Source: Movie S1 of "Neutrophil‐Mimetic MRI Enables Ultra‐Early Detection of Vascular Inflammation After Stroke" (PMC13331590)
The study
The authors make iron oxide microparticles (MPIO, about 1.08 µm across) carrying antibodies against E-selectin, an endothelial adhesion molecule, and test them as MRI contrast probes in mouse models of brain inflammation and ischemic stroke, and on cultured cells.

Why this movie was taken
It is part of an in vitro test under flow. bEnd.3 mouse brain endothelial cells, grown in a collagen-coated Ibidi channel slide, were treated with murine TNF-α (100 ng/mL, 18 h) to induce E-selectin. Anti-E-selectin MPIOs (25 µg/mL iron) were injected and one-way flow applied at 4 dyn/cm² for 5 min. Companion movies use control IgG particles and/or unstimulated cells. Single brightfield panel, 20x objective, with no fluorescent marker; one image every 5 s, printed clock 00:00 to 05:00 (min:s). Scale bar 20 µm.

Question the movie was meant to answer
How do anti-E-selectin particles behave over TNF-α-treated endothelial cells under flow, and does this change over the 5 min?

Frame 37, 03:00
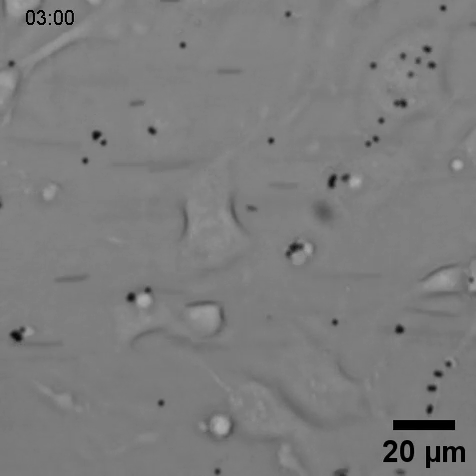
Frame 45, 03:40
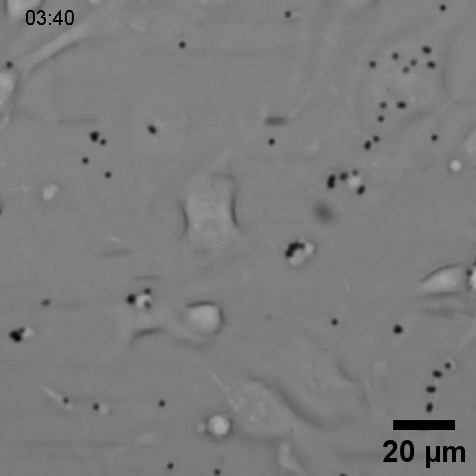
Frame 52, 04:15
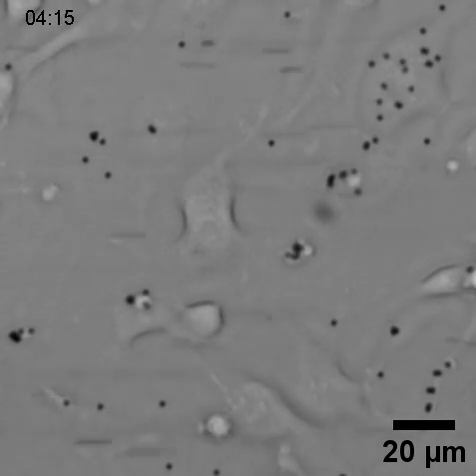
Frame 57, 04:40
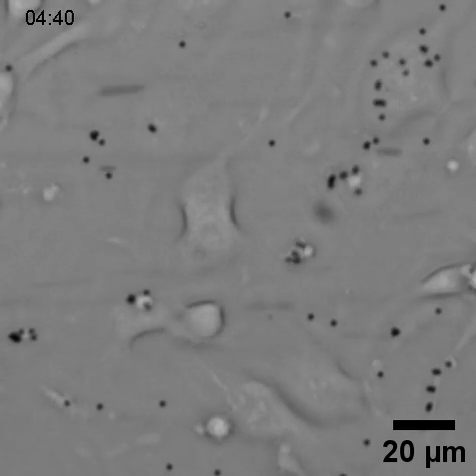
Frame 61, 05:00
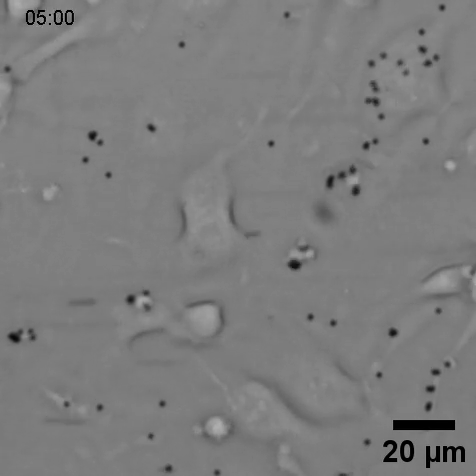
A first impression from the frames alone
Mobile beads come to rest along one common line across the flow. Seen: several beads slide the same way over the nuclear region and nearly all stop at about the same position along the flow axis. They are the single bead released from the two-lobed deposit (03:25-03:50), the 04:00 arrival, the 04:15 arrival and the remaining pair (04:15-04:40). By 04:40 they form a short column transverse to the streaks, next to a bead held since 01:25. At least the first single bead and the 04:00 arrival slowed without visibly hitting a bead, so bead contact cannot explain the whole line. Known: fluid shear varies over an endothelial cell and is usually highest over the nuclear bulge. Inference: beads slip over the high-shear dome and stop where shear falls, or where E-selectin or the actin-anchored membrane changes at the nuclear shoulder. The notes treat each stop as a separate event.

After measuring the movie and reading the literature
Beads slide off one cell's centre, then slow
On one inflamed endothelial cell, six of nine bead objects over the raised central area slid with the flow, but only two slowed at the same position without touching another bead, so a shared stopping line is not shown.

The claim needs stopping positions repeated on many cells, flow reversal and a nuclear or height map. None can be done with these files: one cell in one movie holds enough beads, and the three companion movies have few adherent beads, none sliding. The tests that could be run came out mostly against a common stopping line.

What is seen is sliding. On the favoured cell six of nine bead objects over the pale central disc moved more than 10 px (3 um) with the flow, after linking D, F and G by hand. Automatic linking gives 4 of 8 tracks there and 0 of 39 elsewhere, stable across thresholds. But the zone was chosen after looking, the beads share one cell, and some tracks come from one deposit.

The shared line is weak. Of five beads that slowed independently, two (D and E) did so within a pixel of each other, with nothing in front. A slowed about 4 px short of them; B and C slowed well upstream, on the disc. F and G closed on E and D before merging, so contact may explain them. A pair matching this closely has about a 37% chance under a crude uniform model. The two held neighbours landed in place.

Nor do the beads stop. D and E creep on by 4-7 px, and one bead of the merged group reaches x 369. Speed does not simply fall at the downstream edge: A, B and G were slowest upstream at x 396-402, and G ran fastest at 382-388, just where D and E slowed. Bead darkness, a weak height proxy, shows no return to flank values as beads slow. That does not refute a shoulder effect, but it gives no support.

The simplest account is stop-go motion of weakly held beads, with later ones piling up behind earlier ones. Cause is untested: local fluid force, bond number and membrane anchorage remain open. Shear above raised adherent cells is known to exceed upstream shear (PMC3281875), and apical E-selectin is corralled by a spectrin fence (PMC7548125); neither was measured here.

The source paper counts bound particles per field. Its Fig. 3, the text passages found by search and the supplement text S1-S12 do not mention sliding or place on the cell. Nine searches found no same case. The finding is best kept as a modest lead about slip over one cell's centre, not a stopping line.

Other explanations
1. Position effect at the downstream nuclear shoulder (reader's view): 0.18, lowered. For: 2 of 5 independent beads slow at ~380 and A at ~385, near the visible disc's edge; shear above adherent raised cells is 2-3x upstream in PMC3281875. Against: B and C slow on the disc; A, B, G nearly stop at 396-402; G runs through 382-388 at 6.1 px/frame; no return of bead darkness to flank values; D and E still creep.
2. E-selectin or membrane-anchorage boundary: 0.07. For: apical E-selectin mobility is limited by a CD44-spectrin fence (PMC7548125). Against: no stain; the passages read name no boundary at a nuclear edge.
3. Bead contact explains the whole line: 0.03. Likely for F and G; excluded for D and E at first slowing.
4. Shared local event (surface movement or flow change): 0.06. For: A and B run together. Against: C, H, I and D do not, 28 other tracks moved <=1.7 px, cell marks stay still f42-48.
5. Drift, focus, repeated frames: 0.01. Drift ~1 px against slides of 12-26 px; no repeats.

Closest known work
Nearest opened: PMC7548125 (passages): apical E-selectin mostly confined by a CD44-spectrin fence that supports leukocyte rolling. Same receptor and surface; different: no beads sliding over a nuclear area. PMC3281875 (opened, passages): shear above adherent leukocytes and tumour cells 2-3x upstream, and tumour cells tend to be caught on the downstream side of an adherent neutrophil. Same principle of a raised cell changing flow; different cells and scale. PMC7237145 (opened, passages): E-selectin-targeted nanoparticles, adhesion levels by shear, no subcellular motion found. PMC13331590 (source, opened): same movie, counts only. PMC5663538 and PMC12910434: abstract openings only. LEFT AS NEW: the description that sliding beads in this one field were confined to one cell's central disc. Nine searches of open PubMed Central found no same case, which does not show absence from print.

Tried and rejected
First spot-list script printed nothing; replaced by a check. Straight, stationary line: rejected. Contact for all beads: rejected for D and E. Speed by position and bead darkness as height proxy: run, both mostly against a shoulder brake. Slip-zone threshold test: holds at 4-15 px, but the zone was chosen after the fact and beads share one cell. A/B synchrony: not decisive. Cell movement as cause of the A/B run: marks still f42-48; later hidden by beads. CANNOT BE RUN here: many cells, reversed flow, nuclear, E-selectin or actin stain, height map.

